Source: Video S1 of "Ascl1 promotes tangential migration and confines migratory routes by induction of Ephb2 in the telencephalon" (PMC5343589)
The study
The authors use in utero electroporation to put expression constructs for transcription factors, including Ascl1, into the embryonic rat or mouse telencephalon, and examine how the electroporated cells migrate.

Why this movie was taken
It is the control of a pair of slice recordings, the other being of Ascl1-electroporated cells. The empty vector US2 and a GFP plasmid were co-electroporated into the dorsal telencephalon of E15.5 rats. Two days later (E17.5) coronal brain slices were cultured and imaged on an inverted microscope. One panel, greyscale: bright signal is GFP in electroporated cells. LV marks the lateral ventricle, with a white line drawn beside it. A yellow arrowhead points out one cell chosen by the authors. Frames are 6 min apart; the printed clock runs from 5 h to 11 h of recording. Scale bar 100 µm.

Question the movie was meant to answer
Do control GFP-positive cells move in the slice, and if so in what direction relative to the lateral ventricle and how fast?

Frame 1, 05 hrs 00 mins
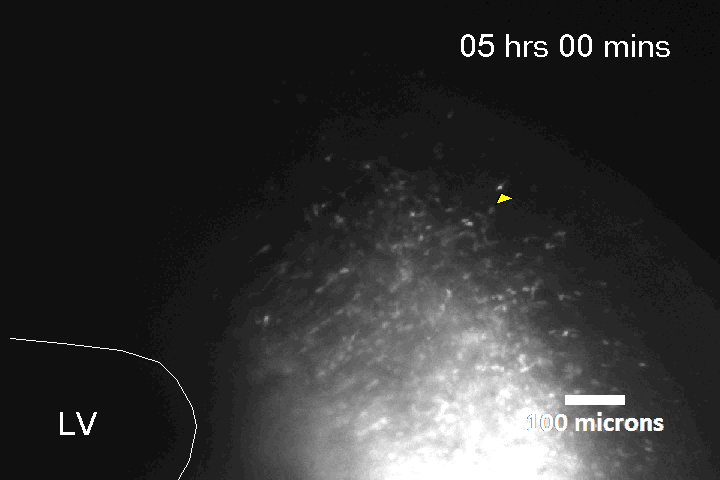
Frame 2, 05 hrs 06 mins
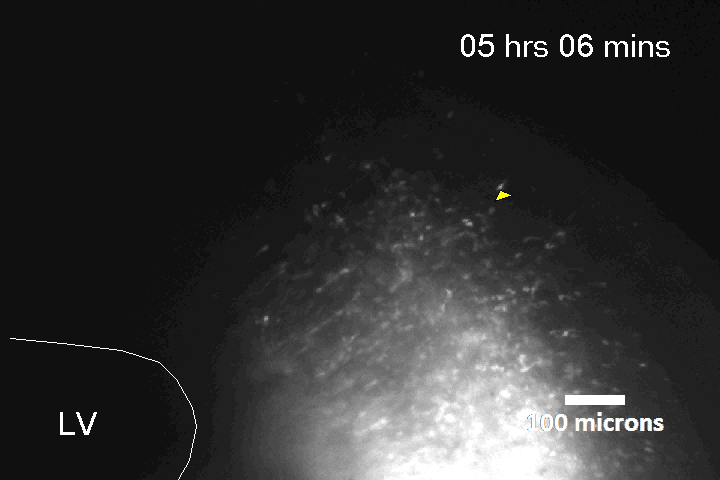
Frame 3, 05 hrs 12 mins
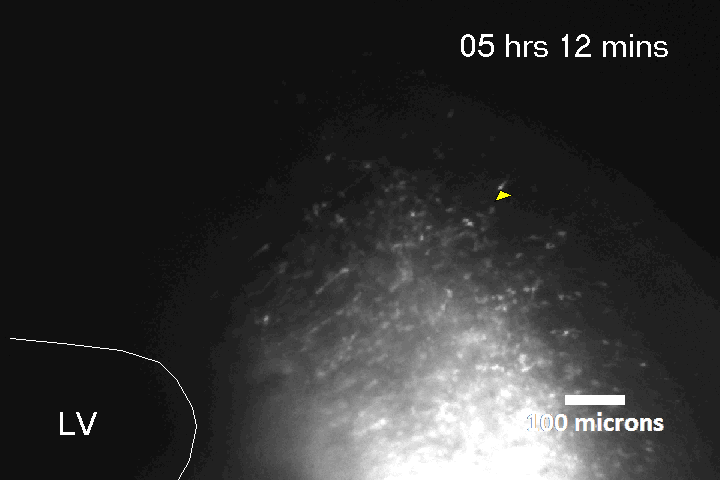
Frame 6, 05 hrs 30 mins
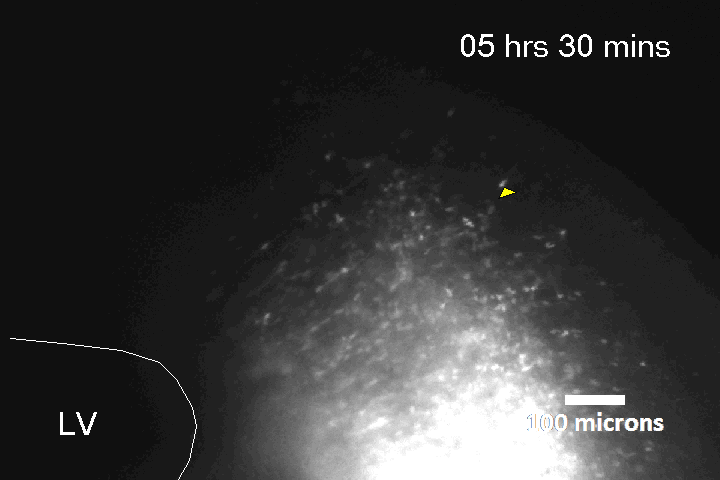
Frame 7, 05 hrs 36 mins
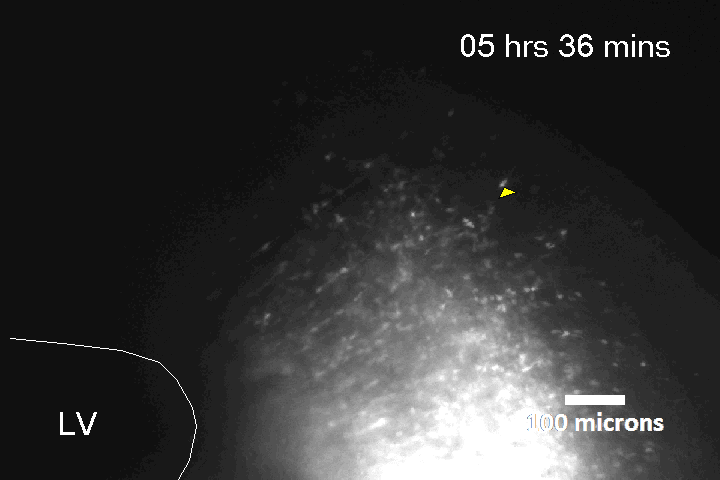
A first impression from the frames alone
A control cell travels toward the ventricle along a pre-existing process and takes a two-lobed step. Seen: the cell has a ventricle-directed process at the start, becomes a spindle after about 07:00 and ends about 50 µm nearer the ventricle, while the arrowhead cell and some fringe cells move outward. From about 10:18 to 10:30 its body elongates into two lobes about 20 µm apart, which read as one larger body with a tapering tail by 11:00. The displacement is well above the 3-4 µm local tissue shift. Known: multipolar-stage neurons can move up, down and sideways, and nuclear steps can pass through a swelling. Inference: this may be a reverse-migrating neuron, a progenitor moving its nucleus, or a tangential migrant. Confidence is high for the displacement and low for the identity. The background states no direction for control cells, so an inward mover matters as a baseline for Ascl1.

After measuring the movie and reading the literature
A control brain cell steps toward the ventricle
In a slice of fetal rat brain, one labelled control cell moved about 35-47 µm toward the fluid-filled ventricle, roughly along its own thin process, while seven of eight tracked neighbours did not, and in its last hour it drew out into two lobes with the signal passing to the front one.

What could not be tested comes first: there is no nuclear label, fate stain or depth information, and the movie ends in mid-step. The finding rests on one cell in one control slice.

That cell is real and does go the other way. It sits on the ventricle-facing edge of the labelled field, irregular in shape, with a fine process pointing down-left. It hardly moves until 07:00, glides as a spindle, and shifts quickly at 10:00-10:36. Its distance to the drawn ventricle line falls by 47 µm; a second tracker, ending two frames earlier, gives 35 µm. Of eight neighbours within 120 µm, seven shift slightly the other way and one also moves inward. Its path lies about 5 µm from the line of the earlier process, though the angles differ by 8-9° and the process was not followed to the ventricle.

In the last hour the spindle draws out, a round lobe forms at its leading tip, a gap appears, and by 11:00 it has filled. I fitted the two lobes separately. From 10:30 to 11:00 rear signal falls from 869 to 500 units and front signal rises from 794 to 1396, while the total does not double. One cell passing its contents forward is the best reading, and it resembles the swelling-then-nucleus sequence of migrating neurons (PMC5532600). Some measurements do not fit neatly: the front share dips before rising, the front peak slips back about 4 µm, and the rear peak barely moves. Division, with near-equal lobes at 10:30, or a second cell remain possible.

Within the slice such movement is uncommon: 4 of 112 full tracks go more than 20 µm inward against 10 outward, and three of the four are ambiguous. In the Ascl1 movie 15 of 326 tracks approach the ventricle, mostly unchecked, so direction alone does not mark the controls.

The paper does not report it. Fig. 3A plots 50 control cells at 90-130°; an inward cell could have been folded into that range or left out. The authors found no MAP2-positive labelled cells below the cortical plate at this stage, and no Gad67-positive control cells in mouse, so an interneuron is unlikely and 'neuron' is unproven.

The kind of behaviour is known: multipolar cortical cells turn apically as well as basally (PMC5472699) and wander up and down (PMC4231986). A 2004 paper by Noctor and colleagues, recalled but not opened, may describe it outright. What is left is a single neat example, of modest interest.

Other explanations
1. Division of a progenitor, about 15%. For: two discrete bodies at 10:30-10:42, near-equal signal at frame 56 (0.48), conserved total, rear peak stays put. Against: no prior rounding, unequal shares by 11:00 (0.74/0.26), gap refills. The described basal-radial-glia translocation is toward the pia (PMC6710321). Not excluded.
2. A second cell or out-of-focus process, about 15%. For: widefield, crowded slice, flux up 15-35%. Against: front lobe continuous with the spindle tip in frames 52-55; no body seen approaching; rear signal falls as front rises.
3. Nuclear movement within a radial glial fibre, about 10%. For: thin LV-directed process. Against: over 200 µm from the LV line, while such movement is confined to the VZ; process not traced to the LV.
4. Interneuron, under 5%. Against: dorsal electroporation; none of the control cells were Gad67-GFP+ in mouse at E18.5 (Fig. S5).
5. Drift, under 3%: contradicted by 7 of 8 neighbours.

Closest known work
Nearest opened: PMC5472699, review: multipolar cortical cells switch direction 'tangentially and radially (both apically and basally)', net movement toward the cortical plate. Same: apical movement at this stage. Differs: no process-led step with a two-lobed body in the passage read.
PMC4231986 (abstract a check, passages opened): erratic moves 'sideways, up and down'; a ventricle- or horizontally-oriented process may become the axon. Differs: here the soma follows the process.
PMC5532600 (opened): swelling, nuclear elongation, nuclear movement in migrating neurons. Differs: pia-bound or tangential cells; nucleus seen there, not here.
PMC6710321 (opened): somal translocation before division, toward the pia. Differs: direction.
Lead from memory, not opened: Noctor et al. 2004, cited in checks, which I recall as describing a ventricle-directed phase in rat cortex; it may cover this finding fully.
Left as new: at most one example of an apical, process-led movement ending in a two-lobed shape.

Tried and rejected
Drift: contradicted by 7 of 8 neighbours. A second labelled cell adding its signal: disfavoured, total does not double. An inward stream: rejected, 4 of 112 full tracks go more than 20 µm inward, 10 go outward, and the other 3 inward ones are ambiguous. The tracker does find visible outward movement near the arrowhead cell, though one track there may follow the moving arrow mark. A second flank cell at (265,248) was tried as a replicate: +22.7 µm inward, but a second body appears on its outer side from about 05:42 and stays separate, so it is not a clean repeat and shows that two bodies need not mean a step. Literature searches gave no closer open primary paper.

